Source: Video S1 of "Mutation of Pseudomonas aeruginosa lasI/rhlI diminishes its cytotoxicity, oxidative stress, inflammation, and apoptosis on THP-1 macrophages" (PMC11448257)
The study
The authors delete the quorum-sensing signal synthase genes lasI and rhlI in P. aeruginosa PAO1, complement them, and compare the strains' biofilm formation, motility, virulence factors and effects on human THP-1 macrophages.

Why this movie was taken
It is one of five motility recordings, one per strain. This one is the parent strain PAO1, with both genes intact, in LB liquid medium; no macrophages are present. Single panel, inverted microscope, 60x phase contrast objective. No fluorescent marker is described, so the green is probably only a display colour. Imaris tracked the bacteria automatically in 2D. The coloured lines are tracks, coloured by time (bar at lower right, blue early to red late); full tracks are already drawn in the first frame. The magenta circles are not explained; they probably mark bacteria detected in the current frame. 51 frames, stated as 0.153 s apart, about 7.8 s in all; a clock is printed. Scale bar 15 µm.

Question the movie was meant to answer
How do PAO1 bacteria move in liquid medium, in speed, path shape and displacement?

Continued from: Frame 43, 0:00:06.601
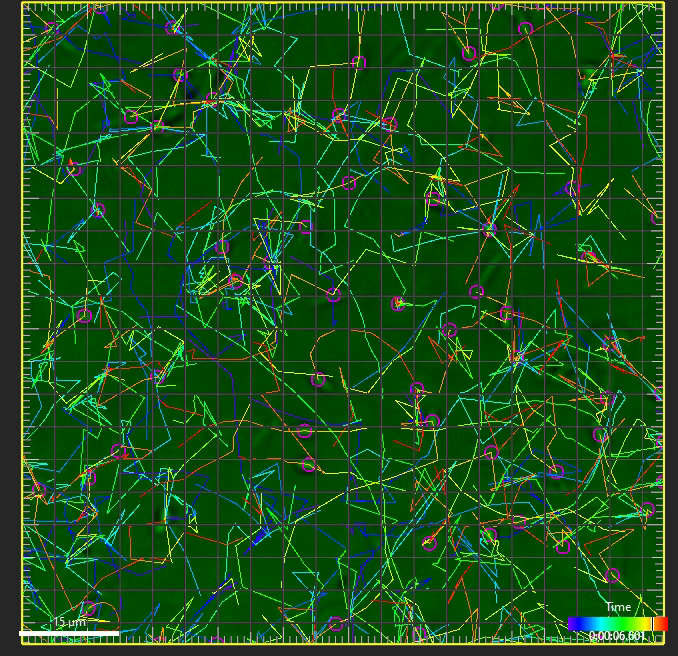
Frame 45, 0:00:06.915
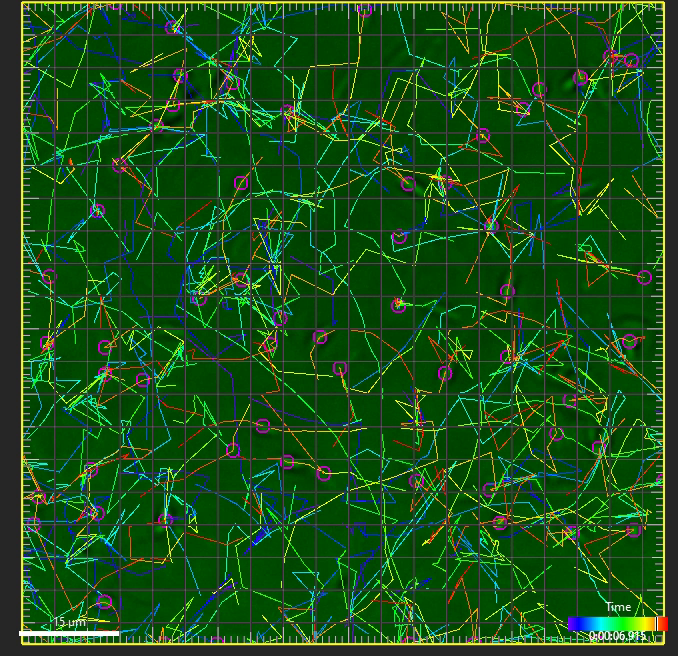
PAO1 cells keep swimming independently, and two runs below the centre extend the contrast in propulsion. The faster cell continues almost straight at about 18, then 22 µm/s, while its neighbour moves the same way at 9–11 µm/s, a little faster than before. Both fit flagellar motors turning one way; the slower cell's change could come from altered load, tilt or detection error, so it is not evidence of a motor response. A smeared cell crosses the same region at about 59 µm/s, almost straight and largely unmarked, perhaps because it lies farther from the glass.

Just above them, a visible cell bends through roughly 50°, moving at about 26, then 19 µm/s without backing up. Another in the lower right does much the same. Near-glass drag could explain such turns, though two steps cannot prove it.

The lower-left body regains its mark without moving, and three upper-left bodies hold position, as attachment predicts. A bright upper-right body is marked only at the end though visible throughout, so slow cells are also undercounted.

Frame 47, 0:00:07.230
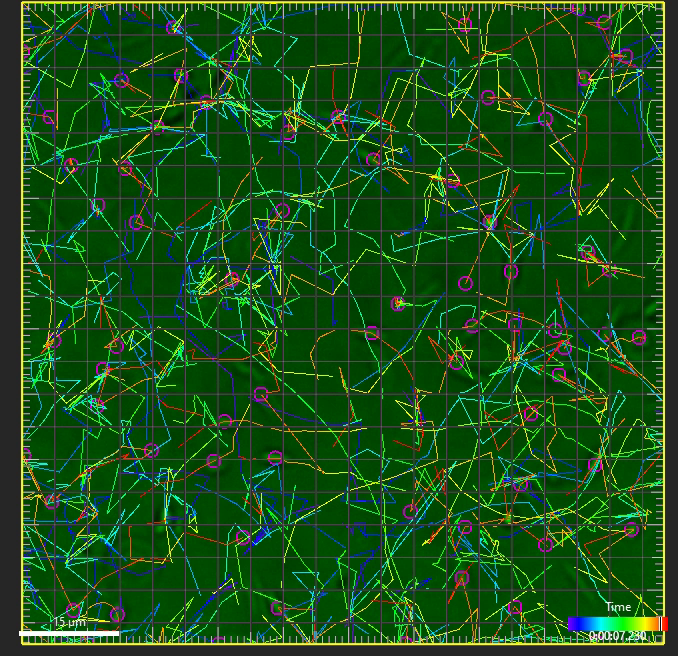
PAO1 cells keep swimming independently, with no shared turn or change of pace. Near the centre, one cell apparently quickens from about 20 to 31 µm/s while its heading swings roughly 30–35°. Its flagellar motor probably kept turning one way while the cell levelled into the focal plane or moved away from drag at the glass. Below it, the faster straight runner probably continues at about 20, then 17 µm/s. Quicker than any of these, a smeared cell runs straight down from the top centre at about 70 µm/s and is not kept by the tracking.

Slower propulsion is also directed: a visible cell right of centre glides straight at 8, then 10–11 µm/s, while one near the bottom left covers a bending path at about 9 µm/s, as rotational drag near glass could produce.

The upper-left and lower-left bodies stay put, consistent with attachment. In the lower right, a bright body creeps just over 1 µm, then loses its mark while still visible, so this track's end would not mean that the cell left.

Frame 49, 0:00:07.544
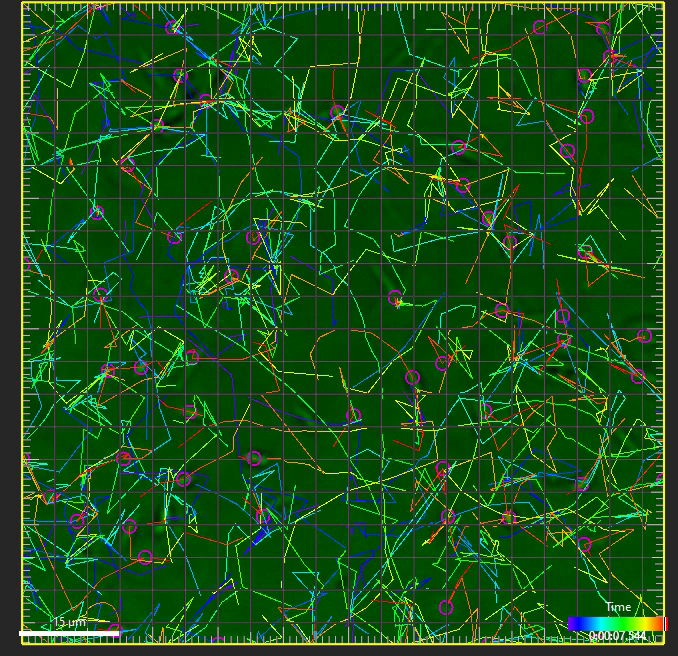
PAO1 cells keep swimming independently, and one now shows a sustained curve. The cell near the centre holds about 31, then 29 µm/s while turning another 25–30° in the same sense as before, as its drawn track confirms. Repeated bending at steady speed fits a flagellar motor turning one way with drag near the glass rotating the body; this makes a brief pause or random reorientation less likely. I earlier suggested it might have moved away from the glass, which now looks less likely.

To the right, the slow glider speeds up to about 16, then 13 µm/s without turning, through lighter load or less tilt. Its body can be followed almost continuously for more than 4 s at about 11 µm/s, so slow swimming here is a lasting state and not a momentary pause. Below the centre, one visible cell slows from 13 to 7 µm/s while a neighbour holds 16–18 µm/s.

The upper-left bodies stay put. The bright lower-right body regains its mark in place, confirming it never left. The faint fixed mark right of centre shifts 1 µm toward a blurred body beside it, as a passing swimmer would cause.

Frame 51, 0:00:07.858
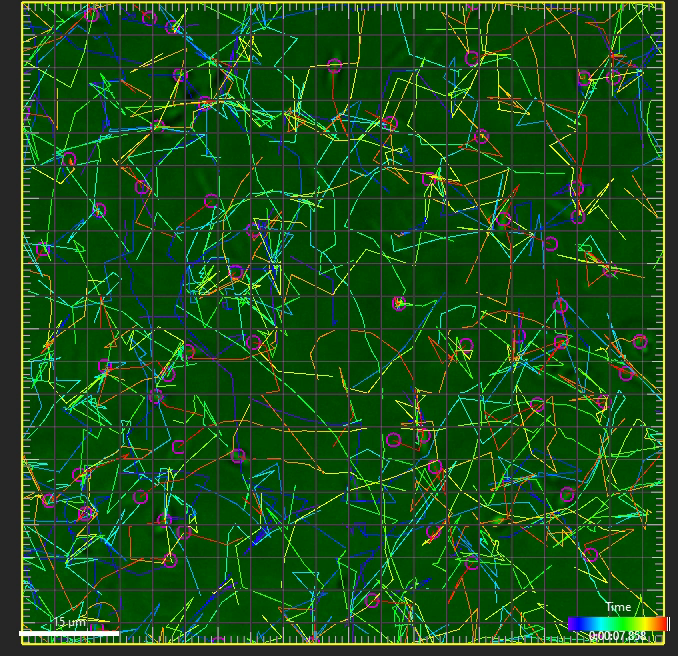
PAO1 cells are still swimming independently as the recording ends, with motor-driven runs differing in both speed and curvature. Below the centre, one visible cell slows to about 5 µm/s, then recovers to 12 µm/s in the same general direction, so its load, tilt or motor output probably changed without a reversal. Its neighbour holds 22–23 µm/s and bends about 25°. Above the centre, another visible cell runs nearly straight as it quickens from roughly 15 to 30 µm/s, perhaps by levelling into the focal plane. The upper-left bodies stay put, and the lower-left body regains its mark in place.

Overall, PAO1 runs that can be followed by their bodies for five frames or more are persistent, typically 14–59 µm/s with a median near 31 µm/s, and the fastest are the least often marked. Of 64 longer runs, 51 curve the same way. Random reorientation has no preferred sense, so most curving cells probably swim near one glass surface with the flagellum turning one way. Reversals remain unproven at this sampling, and this recording alone cannot show what quorum sensing contributes.

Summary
PAO1 cells are a mixed population: many swim independently, while others drift passively or stay fixed. In other work, this species swims with a single polar flagellum, turned by an ion-driven rotary motor. Continuous one-way rotation would explain the persistent runs here, although neither flagella nor rotation is visible.

At 0 s the cells lie scattered singly. By 0.47 s one swimmer covers 13 µm and a largely unmarked one about 30 µm, while several bodies do not move. The apparent reversal at 0.79 s is a mark changing cells: the swimmer goes on, and by 2.2 s has turned through more than 200° in one sense at about 40 µm/s. Around 1 s two elongated cells touch and separate. By 5.0 s one run reaches 55 µm net in 1.7 s, and at about 6.6 s another cell sweeps by at 50–72 µm/s. The upper-left and lower-left bodies are still in place at 7.86 s, so they are probably attached. No coordinated response appears, and differences this quick cannot reflect new quorum-sensing transcription.

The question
Mostly answered for single cells. Followed by their bodies, swimmers range from about 14 to 59 µm/s with a median near 31 µm/s, plus gliders at 5–12 µm/s and a few cells at 70 µm/s or more. Paths are straight or smoothly curved; persistent runs give net displacements nearly equal to path length. Attached-looking bodies move less than 0.2 µm.

The drawn tracks are less reliable. More than a third of the moving marks lie on no clearly visible body, cells above 50 µm/s carry a mark less than half the time, wrong links invent zigzags and reversals, and vertical movement is missed. One strain cannot show what lasI and rhlI contribute; the ΔlasI ΔrhlI recording also holds fast, persistent swimmers (median about 42 µm/s), so these signals are not needed for swimming itself.

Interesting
1. Runs curve with a preferred sense: 51 of 64 bend the same way, and the slower cells bend more per micrometre than the fast ones. One-way rotation near one glass surface is the likely cause; in other work slower near-surface PAO1-type swimmers also curve more (PMC5155295). Tracking at known heights should show the bias fading away from the glass and flipping when a cell reverses.

2. Some slow cells swim steadily. One holds about 11 µm/s for more than 4 s, too fast for type IV pili. Weak motors, heavier drag or tilted paths could explain it; the slowness is fairly sure, the cause not. Three-dimensional tracking with labelled flagella, plus motAB and motCD mutants, would separate these.

3. Not swimming takes several forms. Upper-left bodies are rigidly fixed; a cell right of centre wobbles in place, as pole-attached cells do elsewhere (PMC6759568); an upper-right rod turns and wanders about as a free, idle cell would diffuse. Faster imaging with labelled flagella and pili, and fliC and pilA mutants, could identify what holds or idles them.

